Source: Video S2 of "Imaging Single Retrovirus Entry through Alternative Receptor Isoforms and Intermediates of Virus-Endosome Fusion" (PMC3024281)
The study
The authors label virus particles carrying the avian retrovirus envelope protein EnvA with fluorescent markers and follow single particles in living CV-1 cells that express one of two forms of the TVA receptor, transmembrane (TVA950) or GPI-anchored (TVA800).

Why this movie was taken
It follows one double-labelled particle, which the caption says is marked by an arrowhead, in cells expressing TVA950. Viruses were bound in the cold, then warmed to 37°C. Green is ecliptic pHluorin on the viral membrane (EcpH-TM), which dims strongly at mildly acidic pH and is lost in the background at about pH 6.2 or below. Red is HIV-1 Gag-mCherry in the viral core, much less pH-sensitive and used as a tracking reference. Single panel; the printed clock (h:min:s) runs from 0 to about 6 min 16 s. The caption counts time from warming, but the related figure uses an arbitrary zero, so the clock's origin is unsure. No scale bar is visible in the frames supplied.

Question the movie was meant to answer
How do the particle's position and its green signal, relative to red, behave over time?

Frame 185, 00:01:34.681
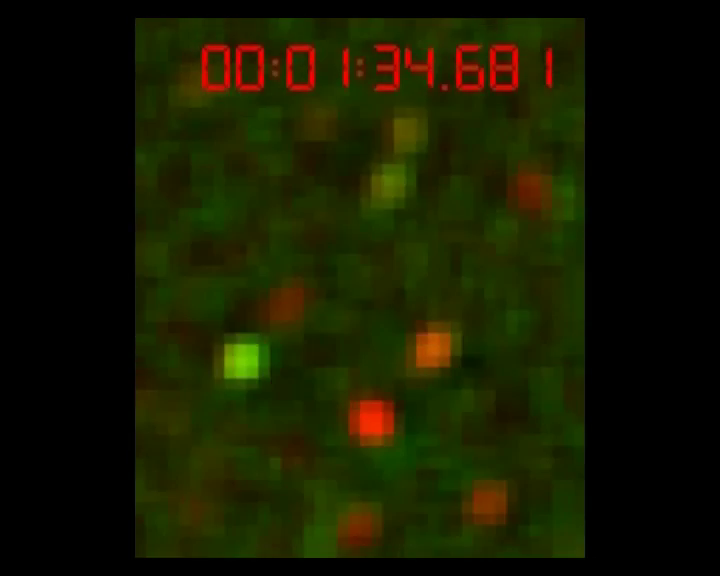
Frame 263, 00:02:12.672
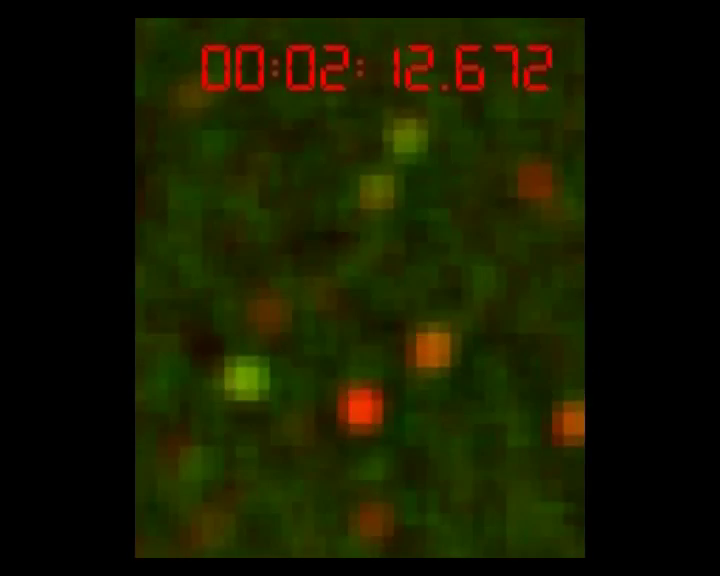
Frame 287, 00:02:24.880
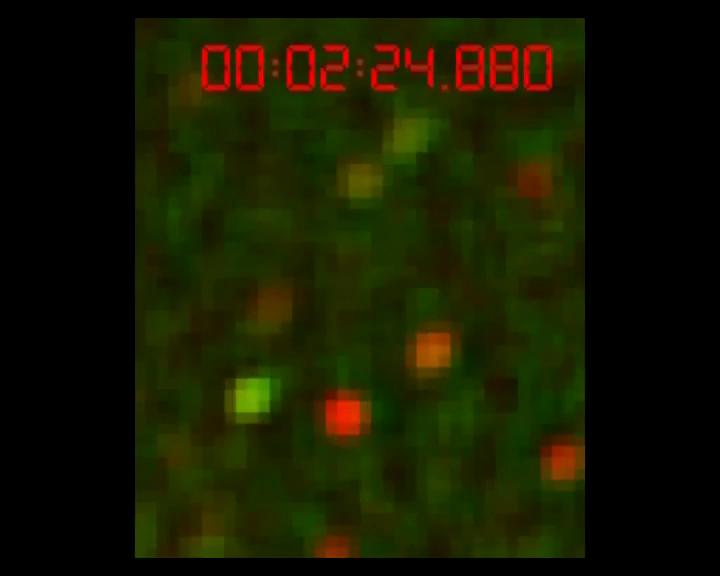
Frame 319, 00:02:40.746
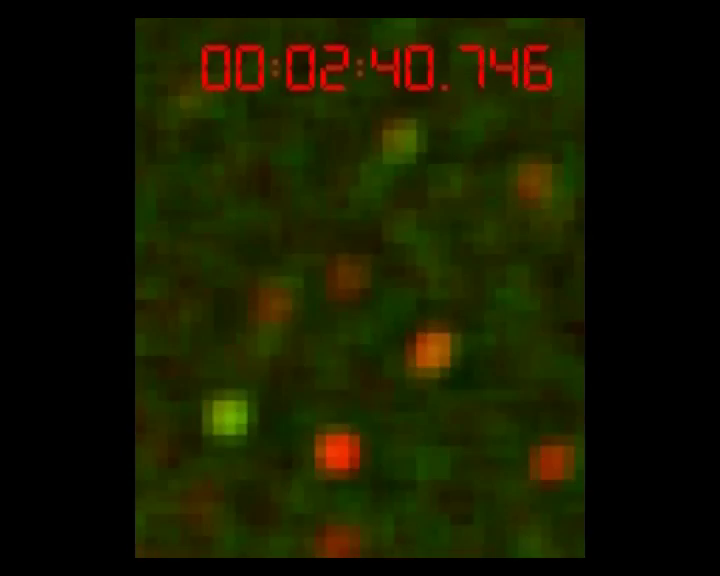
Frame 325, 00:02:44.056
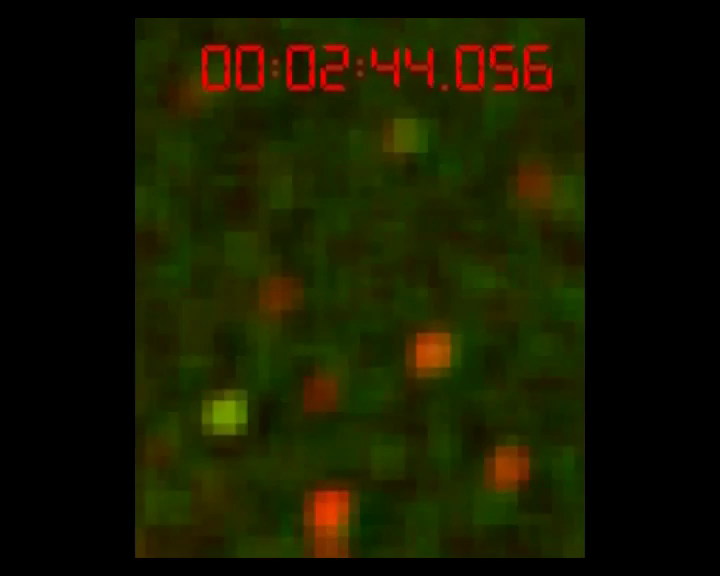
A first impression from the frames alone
After recovery the virus loses EcpH slowly, with stable mCherry and no long run. Frames: EcpH falls to about half by 180-197 s, a third by 229-245 s and below a tenth at the end, while mCherry is unchanged. The virus left behind by the breakaway one and the mixed-label virus keep most of their EcpH, so general bleaching is a poor explanation. The first loss took only seconds. Inference: the virus may have entered a slowly acidifying compartment. A less expected possibility is that acid-activated EnvA, brought back to near-neutral surroundings, joined the viral membrane to a cell membrane through a small pore or narrow neck, letting EcpH-TM diffuse away while uncleaved Gag stayed. Both fit a gradual loss, but only the second would be delayed membrane merging.

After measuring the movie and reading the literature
A recycled virus slowly dims a second time
After its acid-sensitive green label switched back on, one virus lost the green again over three to five minutes while its red core stayed steady, probably because it was taken up once more into a compartment that slowly turned acid, though the cause was not tested.

What caused the second dimming was not tested: nobody neutralised this virus or gave it a pH-insensitive membrane label, and that cannot be done from the files. What is seen is one virus that turns green again about a minute into the movie and then dims slowly. Green falls from 130 units to 102-104 at 120-160 s, 66 at 200-220 s, 40 at 240-260 s and 11 at the end, while mCherry stays between 60 and 75. Two neighbours lose under 0.1% per second, against 0.8-0.9% for the marked virus, so bleaching is not the main cause; steady red argues against focus. The first loss was nearly complete by about 13 s.

The simplest account is that the virus was taken up again into a compartment that acidified gradually. A constant-rate loss from recovery is rejected. But a plateau followed by an exponential starting at 150 s fits as well as a pH-like sigmoid (BIC 1275.8 and 1278.3), so curve shape does not decide the cause. Other results count against a routine pH drop: 10 of 11 TVA950 particles in the paper quenched in under 2 s; this fade is slower than all 6 candidate losses with red kept in Video S1, only one of which was checked by eye; and green ends above its first dark level.

The reader's bolder idea, late membrane merger with escape of the green protein, remains possible but has no positive evidence. The spot neither widens nor gains a halo, although dilute spread would be invisible. Merger with a small endosome would keep the label in place, and in one published case of surface fusion the envelope label left within about 12 s.

The source paper already reports the finding. The legend says the signal 'slowly fades again', the text attributes this to re-internalisation with steady mCherry, and Fig. 3G shows the virus at 3:23, 5:03 and 6:03. Fig. 3F stops at about 130 s, and its drop near 108 s is not in my trace (114±3 before, 108±2 after). Figs. 1, 2, S1 and S4 show no further example. The nearest other paper, with HIV-1 and the same type of sensor, reports quench and recovery, final loss with mCherry kept, bafilomycin sensitivity and no content release. That supports re-uptake by analogy. What remains new is one quantified decay curve, so the score is low.

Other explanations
1. EcpH-TM leaves after EnvA-driven merger with a large cell membrane through a narrow neck (about 6%). For: the virus had met acid; Gag-mCherry is largely the uncleaved Pr55-mCherry band (Fig. S1G) and would stay; a loss starting at 150-160 s fits as well as a sigmoid. Against: loss at constant rate from recovery rejected; no widening or halo, though very dilute spread would be invisible; merger with a small endosome would keep the label in the spot (inference from the paper's argument for DiD); a published surface fusion lost Env.YFP within about 12 s with MA.mCherry kept.
2. Photobleaching as main cause: neighbours lose at most about a tenth as fast; under 3%, but a small contribution is likely.
3. Focus or depth: red would fall too; under 2%.
4. Identity swap: continuous track, red about 70 against about 43 for the faint neighbour; under 2%.
5. Proteolysis of EcpH in an endosome: untested; about 2%.

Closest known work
PMC3024281 (source, opened): same virus, same slow fade, same leading interpretation; lacks the full time course and in-field bleaching controls.
PMC4749635 (passages opened), nearest outside the source: HIV-1 with EcpH-ICAM and mCherry; quench and recovery repeated, prolonged recovery, final loss with mCherry kept, bafilomycin control, no content release. Differs in envelope, cells, and the recovered state is not described there as fading over minutes in the passages read.
PMC4065388 (passages opened): ASLV with EcpH-ICAM; quenching goes with Rab5 acquisition, abrupt or gradual.
PMC2762461 (passages opened): Env.YFP leaves in seconds with MA.mCherry kept after surface fusion, the departure rival without acid exposure.
PMC3349758 (passages opened): synchronised ASLV fusion; no matching fade found.
What is left as new: only the quantified decay of one virus.

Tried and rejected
Photobleaching by 2 neighbours. Focus or background, by red and field medians. Visible escape of EcpH by recentred profiles, negative but blind to dilute spread. Constant-rate leak from recovery rejected; delayed leak tested and NOT rejected. Curve shape as a proof of acidification: withdrawn. The faint-particle track jumped to the marked virus at about 115 s; later values discarded. Automatic counting of Video S1 losses was unreliable because tracks swapped particles. A step at 108 s, as Fig. 3F shows, was looked for and not found.

